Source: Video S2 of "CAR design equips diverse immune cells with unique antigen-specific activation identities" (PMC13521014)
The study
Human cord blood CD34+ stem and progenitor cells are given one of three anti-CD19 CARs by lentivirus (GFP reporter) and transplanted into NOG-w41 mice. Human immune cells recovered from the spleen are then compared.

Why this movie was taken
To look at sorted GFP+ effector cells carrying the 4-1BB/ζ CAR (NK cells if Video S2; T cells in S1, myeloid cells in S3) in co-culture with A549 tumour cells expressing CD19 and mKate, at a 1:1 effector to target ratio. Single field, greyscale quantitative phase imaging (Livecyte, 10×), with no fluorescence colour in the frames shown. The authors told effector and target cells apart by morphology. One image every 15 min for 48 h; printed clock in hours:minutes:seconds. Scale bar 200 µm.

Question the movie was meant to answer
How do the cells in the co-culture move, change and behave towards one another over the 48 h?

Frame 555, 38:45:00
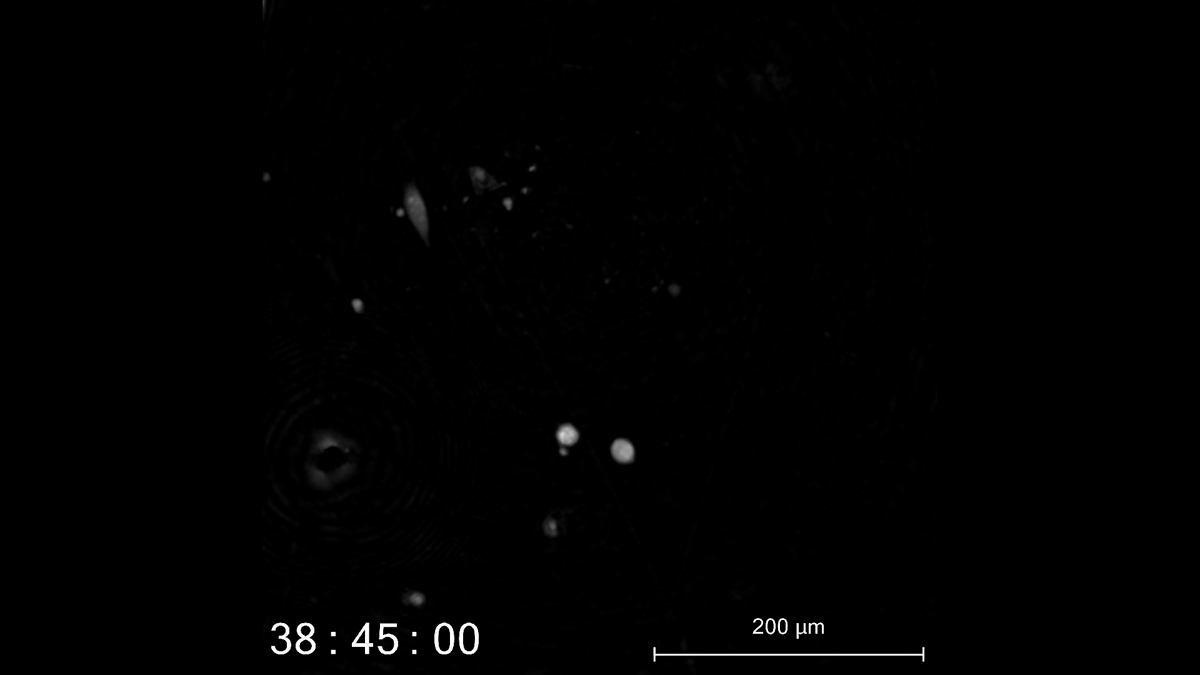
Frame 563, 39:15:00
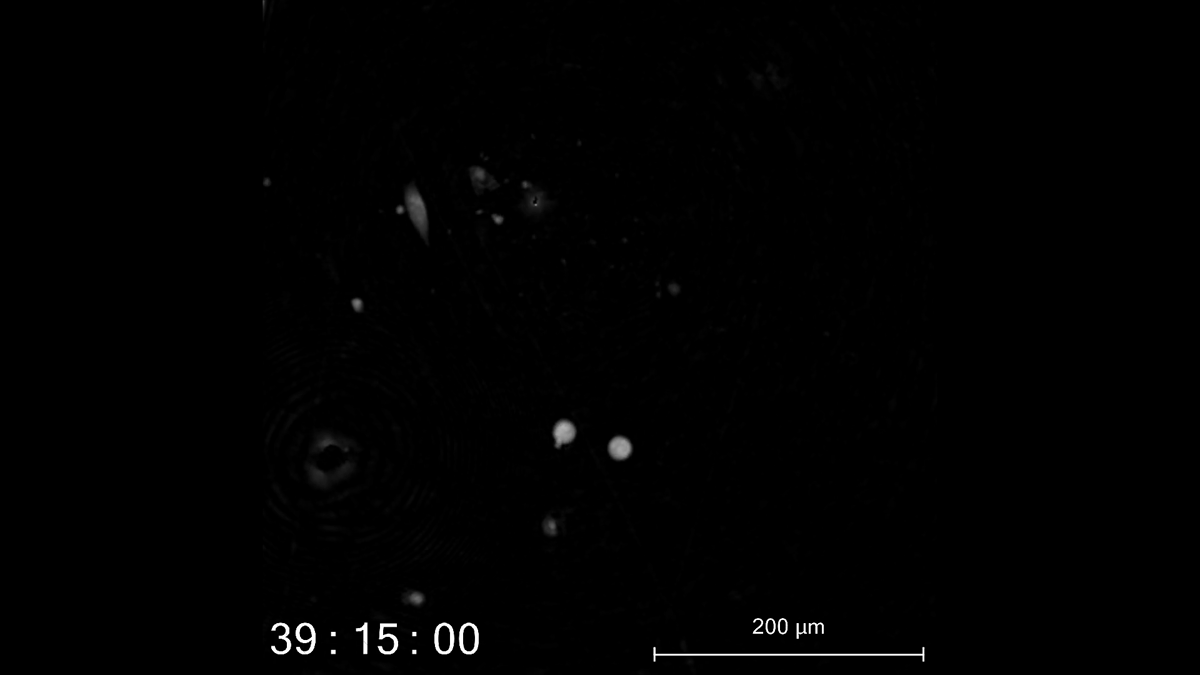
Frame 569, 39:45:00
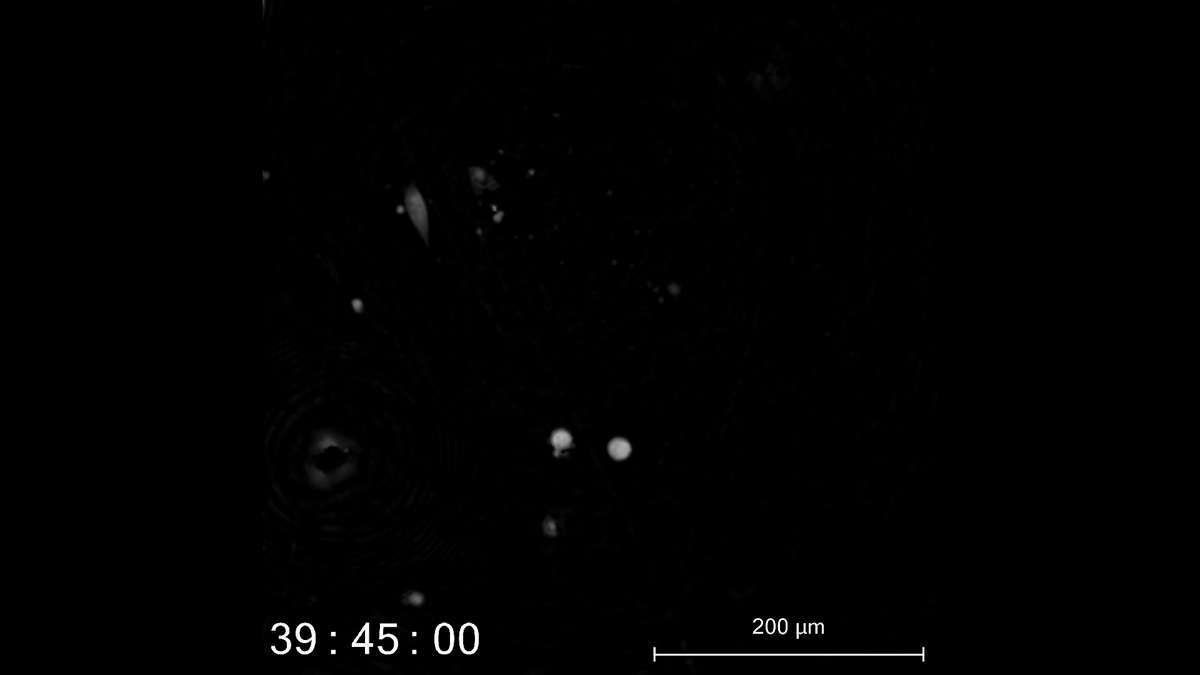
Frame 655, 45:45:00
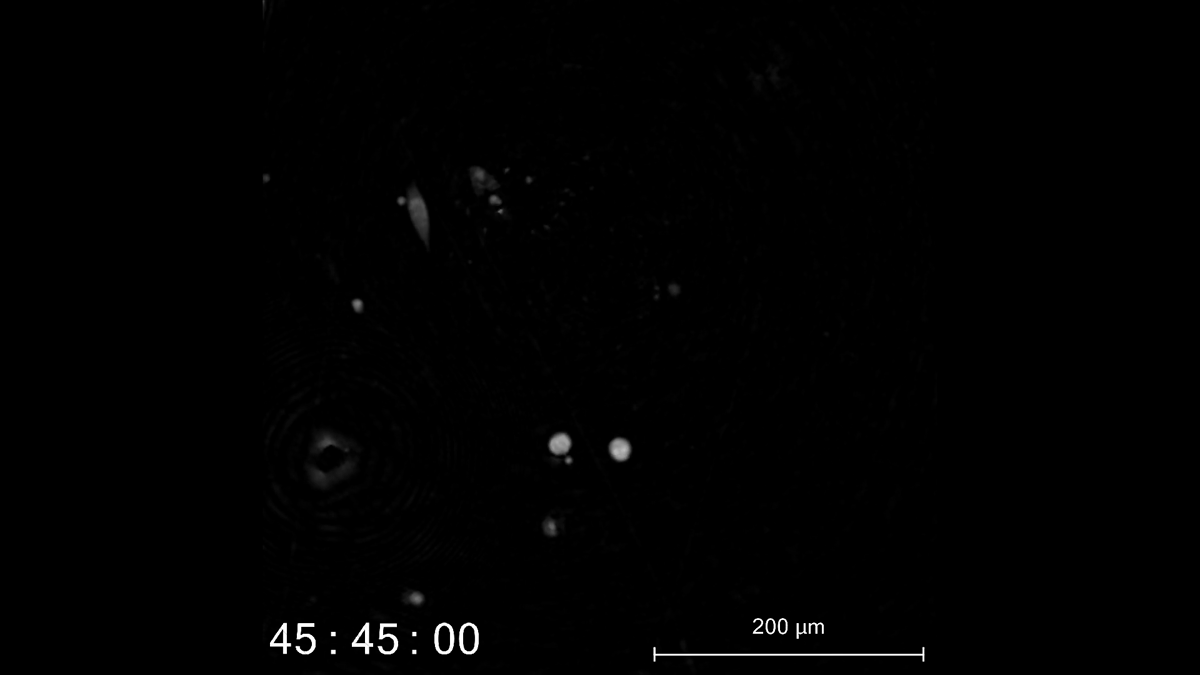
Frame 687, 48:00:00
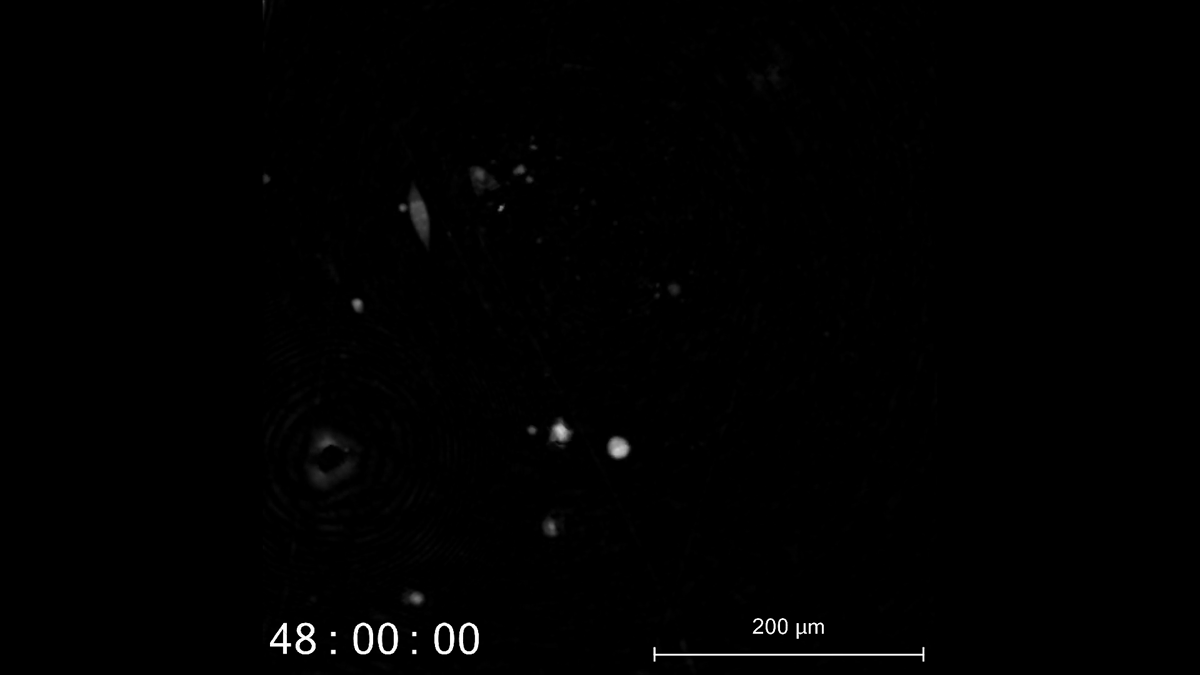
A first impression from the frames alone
The attached body lets go within about half an hour of its tumour cell's probable collapse. Seen: the same-looking small body stays on or within a few micrometres of this A549 cell for nearly the whole movie and is still below it at 47:45. The cell becomes knobby by 47:30 and star-shaped with a dense core by 48:00. At 48:00 a body of matching size and phase signal lies about 20 µm to the other side, a large step for something that had barely moved by itself. Known: in other work, cytotoxic T and NK cells detach once target caspases are active, and stay bound for long periods when killing fails. Inference: this may be such death-coupled release after a very slow kill. The movie ends before death or departure is certain, and blebbing could have pushed a passive fragment away.

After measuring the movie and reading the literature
Small cell separates as its tumour cell shrivels
In the last image of a 48-hour film, one small probable NK cell that had stayed with one tumour cell for almost two days is suddenly about 30 µm away, just after the tumour cell blebs and shrinks; whether the dying cell caused the release cannot be told, and in the same film another attached body leaves a living tumour cell in a step of the same size.

First, what cannot be tested here: the movie has no GFP, no caspase or death signal, 15-min sampling and no frame after 48:00. Everything below rests on one body, one tumour cell and one separated time point.

A small round body stays on or near the left tumour cell of the lower pair for almost the whole film. The authors' Figure 2G shows this field at 08:00:01 with this contact boxed as NK binding, which also identifies the movie.

The observation holds. The tumour cell is smooth at 47:15, blebbed at 47:30, shrunken at 47:45 and star-shaped at 48:00. The body is below it at 47:45. At 48:00 a similar body lies to the left, a step of 29.9 µm and the largest of 184 (median 2.7 µm), while static objects stay put. Its grey sum and width match the body when last free, and the cell's own signal is steady over the step. Against identity, the body looked brighter just before, perhaps from the neighbouring cell's halo. Against certain death, the cell recovered from a milder bout at 46:15.

Release coupled to a slow kill is not established. The body stood clear of the same living cell from about 23 to 28 h. At 22:15 another attached body left the spindle cell in one 29.1 µm step, and that cell is intact at 48 h. So of two such steps noted, one goes with a collapse and one does not. That second body is two-lobed and heavier, so the comparison is imperfect. In favour of coupling, the one other plain round body remains beside its surviving target to the end, and the only very large step of our body falls two time points after strong blebbing. Against a kill, the neighbouring tumour cell rounds over the same hours with no body attached, an isolated round cell breaks up with none, and the paper finds no clear cytotoxicity. The other two movies give no clean test (0 of 2); an earlier S3 counter-example of mine was wrong and is withdrawn.

The simplest account is loss of foothold on a blebbing, shrinking cell, then passive movement (about 45%). Active release is about 20%, unrelated separation 20%, a different object 14%, stage jump 1%. NK departure around target death is well documented. Only the near-48 h association would be new, in a single unlabelled pair. A test needs GFP, a caspase reporter with and without inhibitor, 1-2 min frames and imaging past 48 h.

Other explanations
1. Active NK release after target caspase activation (the reader's idea), about 20%. The tests it needs (caspase reporter, GFP on the body, caspase block, frames after 48 h) cannot be run on this movie. For: the order of events; the authors box this contact as an NK binding event; the one other plain round attached body, on the spindle cell, is still beside its surviving target at 48 h. Against: the 23-28 h gap without death; the spindle-cell departure below; the neighbouring tumour cell rounds over the same hours with no attached body seen; a lone round cell breaks up from about 10.5 h with none seen; no clear cytotoxicity in the paper.

2. Separation unrelated to the collapse, about 20%. Of 2 attached-body steps above 25 µm noted in this movie, 1 accompanies a collapse and 1 does not: at 22:00-22:15 a body moves from (423,216) to (462,220), 29.1 µm, off the spindle cell, which is intact at 48 h. The same cell's body also stepped 14 µm away at 14:00 and came back at 14:45. Limit: that body is two-lobed and heavier, so it may be debris or a dying cell. The departures were noted by eye, not by a full census. Against: nothing comparable in 183 other steps of our body.

3. A different object at 48:00 (bleb or debris), about 14%. For: one time point; brightness change from 47:45. Against: match to the free body, steady cell signal.

4. Stage jump, about 1%: static objects stay put.

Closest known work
Nearest opened: PMC6122987 (passages). NK cells contact, kill and detach within minutes to hours; it cites Jenkins 2015 that blocking target caspases prolongs NK contact. Same: departure around target death. Differs: labelled cells, death dye, many pairs. What is left as new is only the near-48 h association before separation, in 1 unlabelled pair.
PMC8008054 (passages): times detachment after the kill; CD20-antibody targets, kills from within 12 min to almost 3 h.
PMC5216932 (passages): primary NK cells kill adherent U-2 OS slowly through FasL with contacts under 4 min, or by granules with 10-20 min contacts. Slow death of adherent targets is the same; contact length differs.
PMC1828617 (passages): serial contacts and lysis by NK cells.
PMC8410835 (abstract opening only): T cells often fail to kill solid-tumour cells one to one and need several hits.
PMC4354371 (Jenkins 2015; not in the open collection): direct precedent, known here only through the citing paper.

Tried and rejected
Withdrawn on recheck: my first report said a body in S3 separates at 28-28.5 h, hours before its cell breaks up. Frame by frame it moves round to the cell's right side and is lost from view at about 29 h. It is no longer used.
Measured on recheck: the spindle-cell step, earlier read by eye, is 29.1 µm; but that body is two-lobed, with a larger grey sum (5260-5600 in an 8 px disc, a wider disc than the 6 px used for our body), so it is a weaker control than first stated.
Stage jump: rejected. Body hidden over the cell or freshly shed bleb: disfavoured, not excluded.
First S3 crop cut the pair; redone. Grey values are display-scaled, so sums are relative only.

